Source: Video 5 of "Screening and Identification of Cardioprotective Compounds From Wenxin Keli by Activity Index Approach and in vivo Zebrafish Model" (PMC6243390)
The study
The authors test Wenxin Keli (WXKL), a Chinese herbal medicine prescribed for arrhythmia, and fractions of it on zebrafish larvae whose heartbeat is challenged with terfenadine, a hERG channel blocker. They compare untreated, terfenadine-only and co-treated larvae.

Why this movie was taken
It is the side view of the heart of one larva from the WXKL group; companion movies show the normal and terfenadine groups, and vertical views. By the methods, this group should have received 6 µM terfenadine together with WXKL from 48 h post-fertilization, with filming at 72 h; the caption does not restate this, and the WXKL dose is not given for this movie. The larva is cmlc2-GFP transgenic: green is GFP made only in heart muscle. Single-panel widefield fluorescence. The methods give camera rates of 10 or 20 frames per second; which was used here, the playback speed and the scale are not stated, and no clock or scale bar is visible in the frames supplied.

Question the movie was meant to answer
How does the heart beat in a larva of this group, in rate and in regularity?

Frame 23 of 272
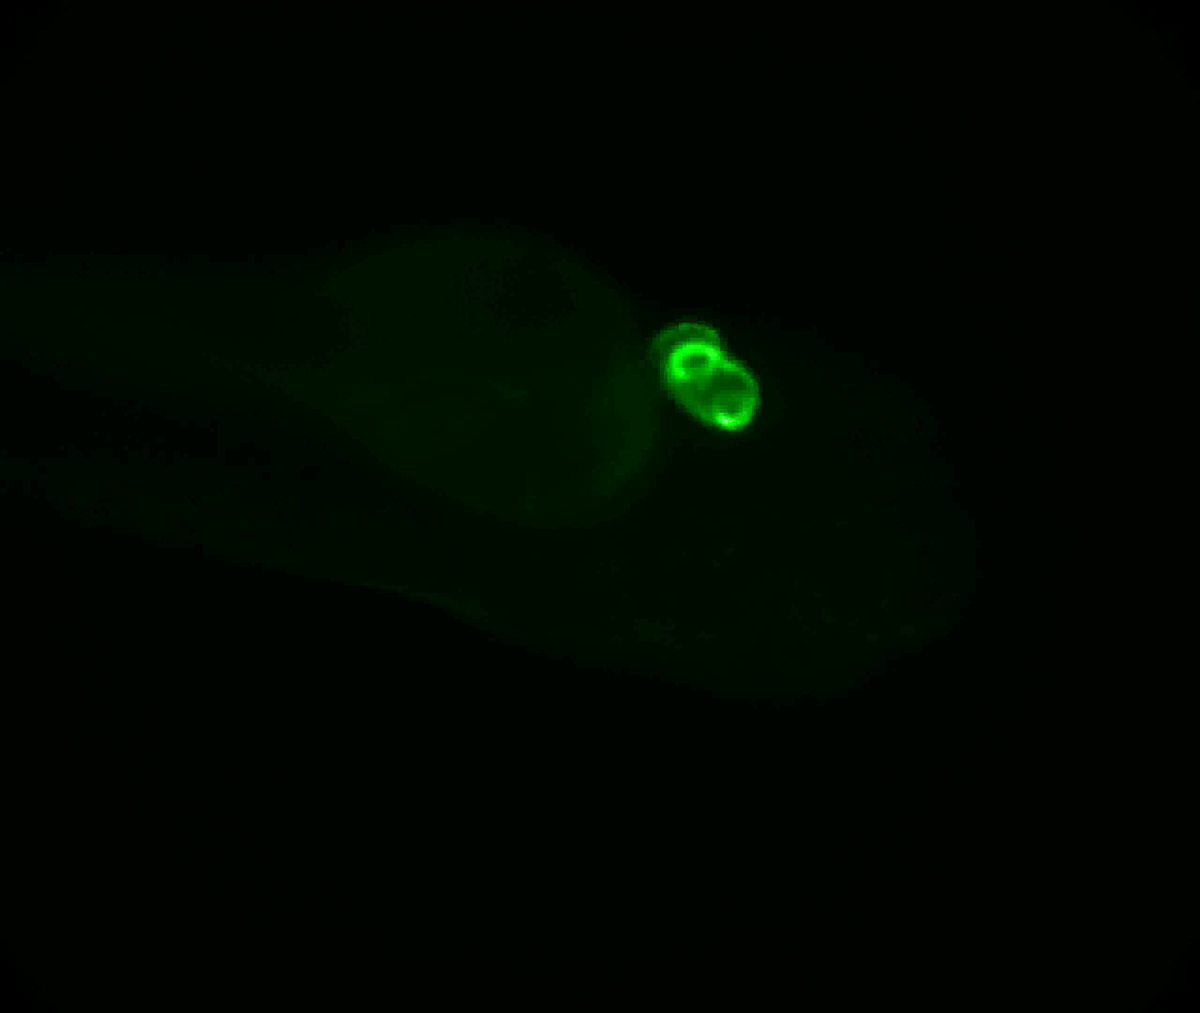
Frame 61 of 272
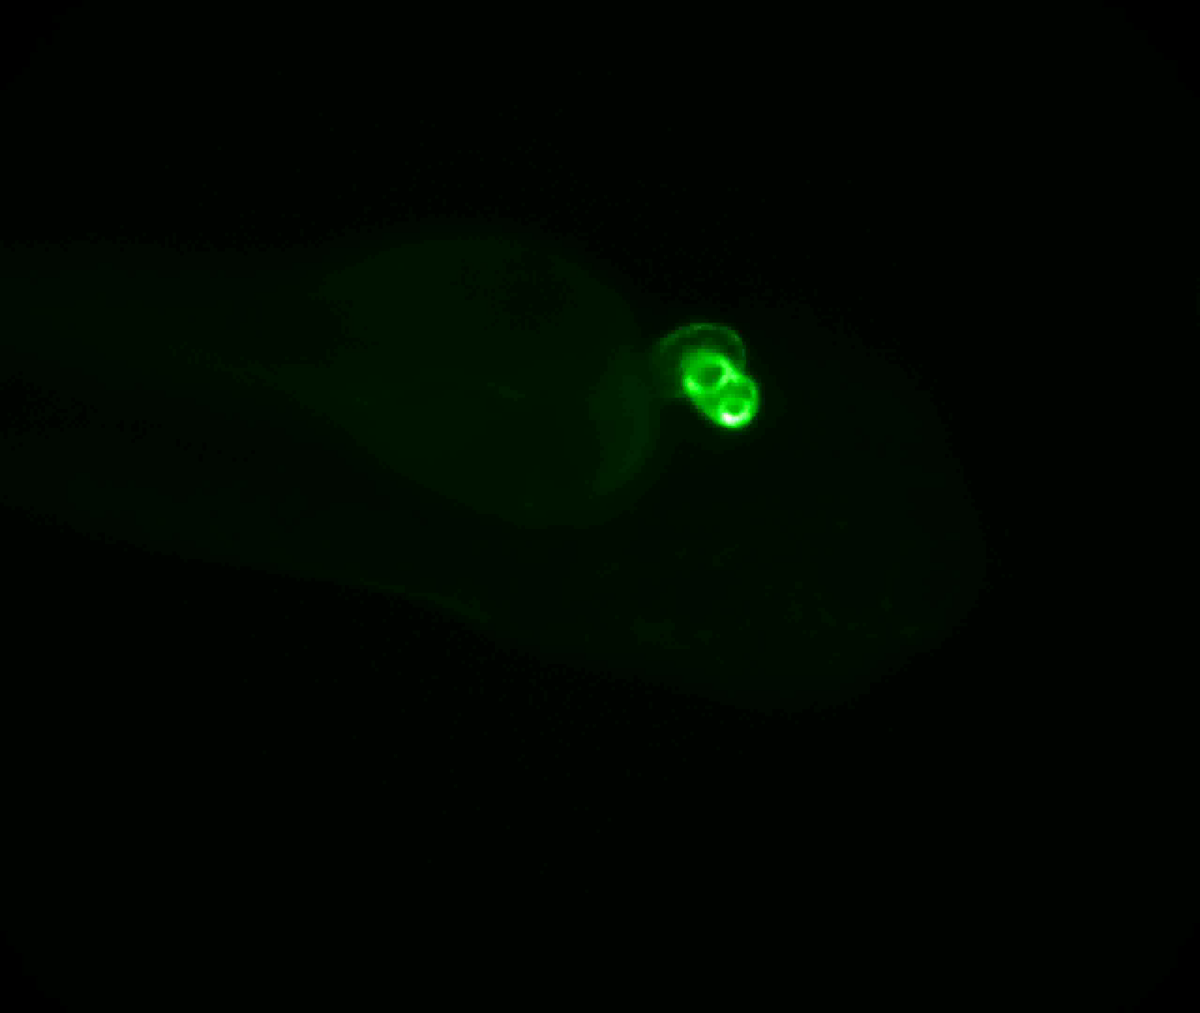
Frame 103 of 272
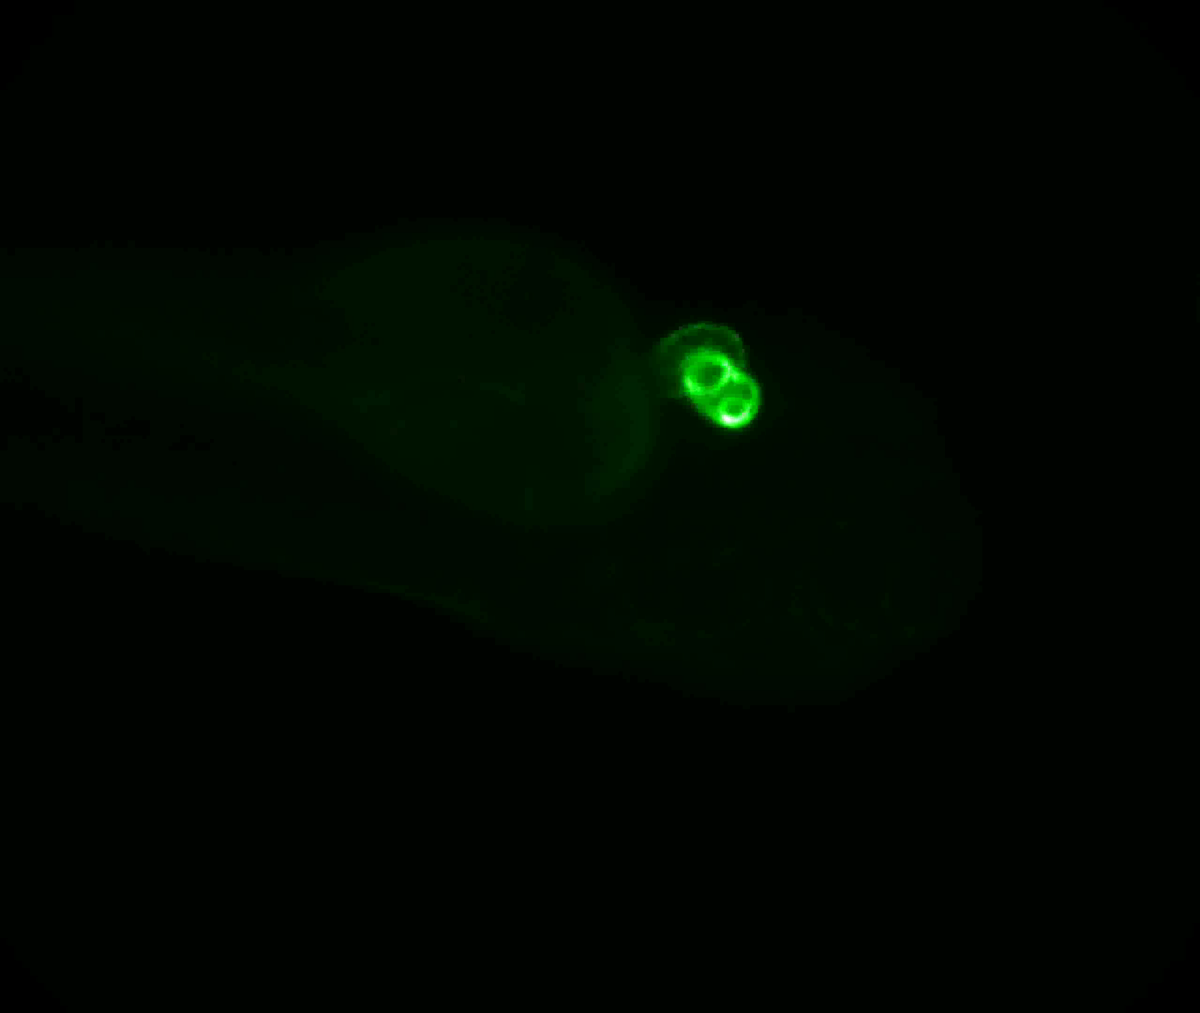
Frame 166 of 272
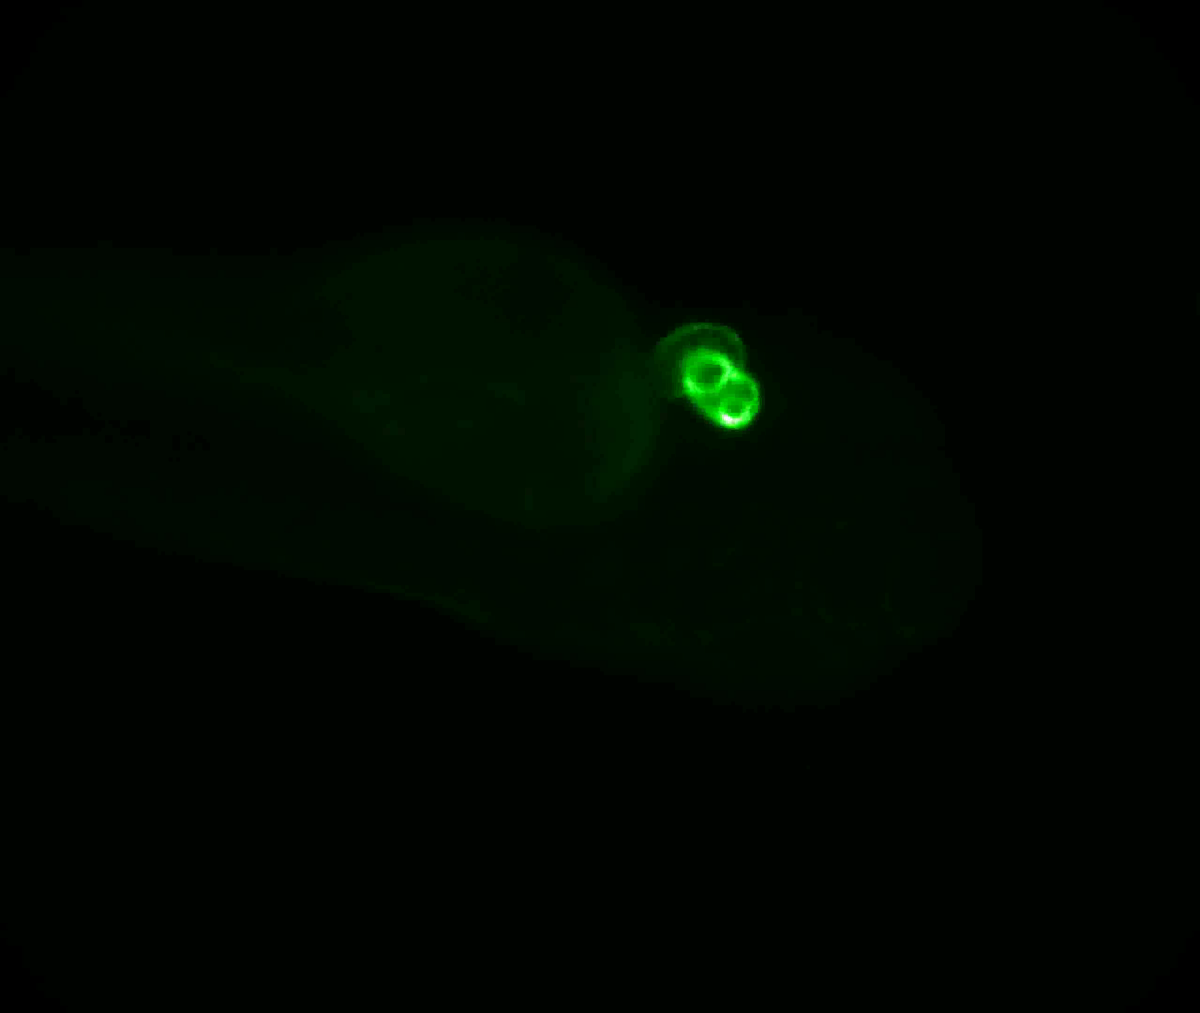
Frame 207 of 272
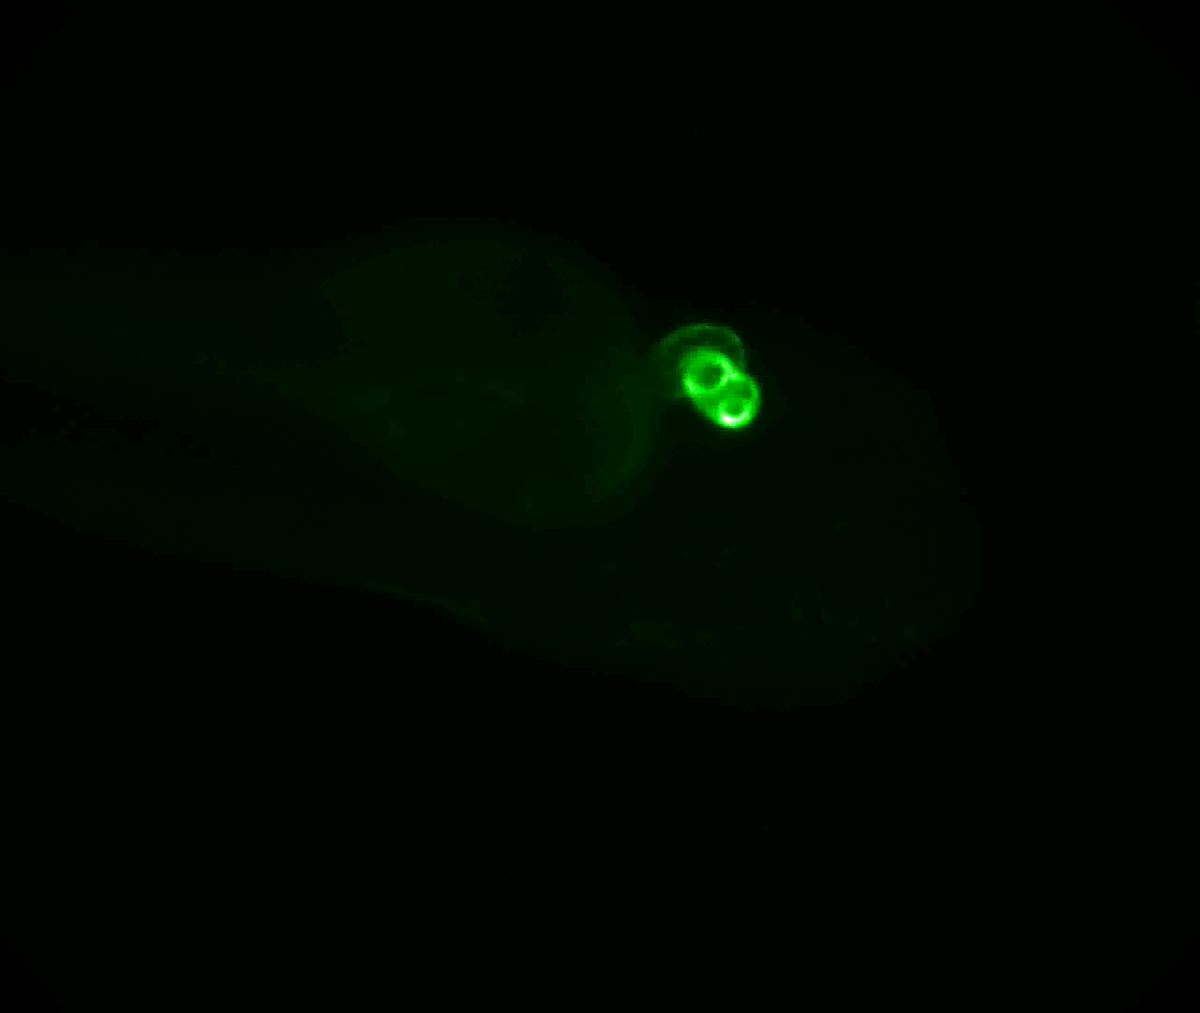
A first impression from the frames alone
The ventricle is still contracted when the unanswered atrial stroke arrives, pointing to refractoriness. Seen: the ventricle is tightest about 7–9 frames after filling (for example 31, 93, 178, 240, 263) and is only starting to loosen at the mid-cycle atrial stroke about 11 frames after the main one (compare 139 and 201). Inference: contraction, and probably the action potential, fills most of one atrial period, so the next impulse would meet refractory muscle. A failing atrioventricular canal is the rival explanation, and reported sodium-channel effects of WXKL could also favour dropped beats. Contraction may be longer simply because the ventricle beats half as often.

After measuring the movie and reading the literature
Ventricle still squeezed when the skipped beat arrives
In two of two movies labelled WXKL the ventricle answers every second atrial beat and is still at about its smallest size when the unanswered beat starts, as a 2021 study already described for terfenadine-treated zebrafish larvae.

The cause of the skipped beats cannot be tested here: the movies show muscle shape, not voltage. What they show is mechanical.

In Video 5 the ventricle answers every second atrial stroke. The file holds 114 distinct images on an uneven repeat schedule, so I folded them on the beat in file time, which fitted best. Thirteen ventricular cycles recur every 20.9 frames. A smaller mid-cycle atrial dip is clear in 10 of 13 and weak in 3. The mean atrial period, 10.5, is near the untreated 10.6 and 9.8, so the atrium is not unusually fast.

The reader's observation holds. Ventricular area reaches a flat minimum and re-expands at 8.4 (7.9-8.8), while the unanswered atrial stroke begins at 8.65 (7.95-9.35). In the image before the dip the ventricle is within 10% of its minimum in 11 of 13 cycles. Video 6, the only other WXKL movie, repeats the pattern, with re-expansion at 22.15 and atrial onset at 21.85 of 23.87 frames. The two movies may or may not show one larva.

The interpretation stays open. What matters is the ventricle's state when the impulse should have arrived. In Video 5 a reply was due near phase 12, about 3.7 frames after re-expansion began; in Video 6 the margin is about one frame and poorly fixed. The controls disagree by eye: the side view stays small until about the next atrial stroke yet conducts 1:1, whereas the vertical view re-expands earlier. In terfenadine Video 3, four of four second unanswered strokes follow a near-still ventricle. Small size may also partly mean an empty chamber awaiting the atrium, though later slow filling in Video 5 argues for some active contraction. A long action potential is still my first choice, mainly from pharmacology and earlier work; block in the canal comes next.

The idea is already in print. PMC8533351 reports 2:1 block in 94% of terfenadine-treated larvae, with the ventricle remaining contracted during the missing excitation and refractoriness suggested. The source paper mentions AV block in its terfenadine group, says WXKL stabilised rhythm, and counts ventricular beats; its Fig. 3 does not separate the chambers. What is left is a caution: in two of two WXKL-labelled movies a regular ventricle still means 2:1 block. No claim about WXKL's effect follows from so few movies of unstated dose.

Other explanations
1. Block in the AV canal or at the ventricular edge: about 30%. For: movie 5 had begun relaxing before the missing beat was due; in Video 3, 4 of 4 second unanswered strokes (file frames about 52, 118, 182, 247) follow a near-still ventricle and bring only small movement, no full beat (read from plots). Against: regular 2:1 with a small ventricle at the stroke is expected of long QT. Untested: canal not resolved.
2. Other, including longer contraction merely because the ventricle runs at half rate: about 10%. No paced comparison exists; control contraction length was not measured reliably.
3. The ventricle is small because it is empty and refills with atrial strokes. This does not explain the block, so it gets no share, but it weakens 'still contracted'. For: re-expansion coincides with atrial onset in 2 of 2 WXKL movies; area in Video 3 stays flat between strokes. Against: later area gain without a stroke in movie 5.
4. Artefact (repeats, aliasing, splice): rejected as source of the 2:1 pattern; a second movie repeats it and no splice was seen.
5. The mid-cycle narrowing in movie 5 is passive: not excluded for weak cycles 2, 5 and 12, but unlikely overall, since in Video 6 the well-separated atrium contracts strongly at every beat.

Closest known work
Nearest: PMC8533351 (opened, passages): 10 uM terfenadine for 24 h from 3 dpf; atrio-ventricular ratio 0.51, 2:1 block in 94% of larvae, and 'during the missing ventricular excitation, the ventricle remained contracted, suggesting that it was in refractory period due to a prolonged plateau phase and delayed repolarization'. Same sign, drug and inference. Different: dose, age, no WXKL. Left as new: only that two WXKL-labelled movies show it, plus the timing caveat.
PMC5090966 (opened, passages): terfenadine-sensitised 2nd-degree AV block in miR-19b-deficient embryos, with APD prolongation; contraction state not described in the passages read.
PMC2811208 (opened, passages): clinical 'pseudo 2:1 AV block' from prolonged ventricular refractoriness.
PMC8771564 (opened, passages): calcium and contraction imaging; no 2:1 block seen in the passages.
PMC10969970 (not opened): popdc1 AV block.

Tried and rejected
First crop missed the heart. Image-index timing fitted worse. Looping/splicing searched for, none found. Intensity and peak set aside for clipping. A bright-area trace failed in terfenadine Video 4. The two control views disagree on when the ventricle re-expands and were not fitted, so control contraction length is unknown. Earlier wording 'two larvae' and 'a dip in every cycle' was too strong and is narrowed. The idea that WXKL converted a worse block to 2:1 is dropped. No calls remain for refitting controls; voltage and canal tests are impossible with these movies.

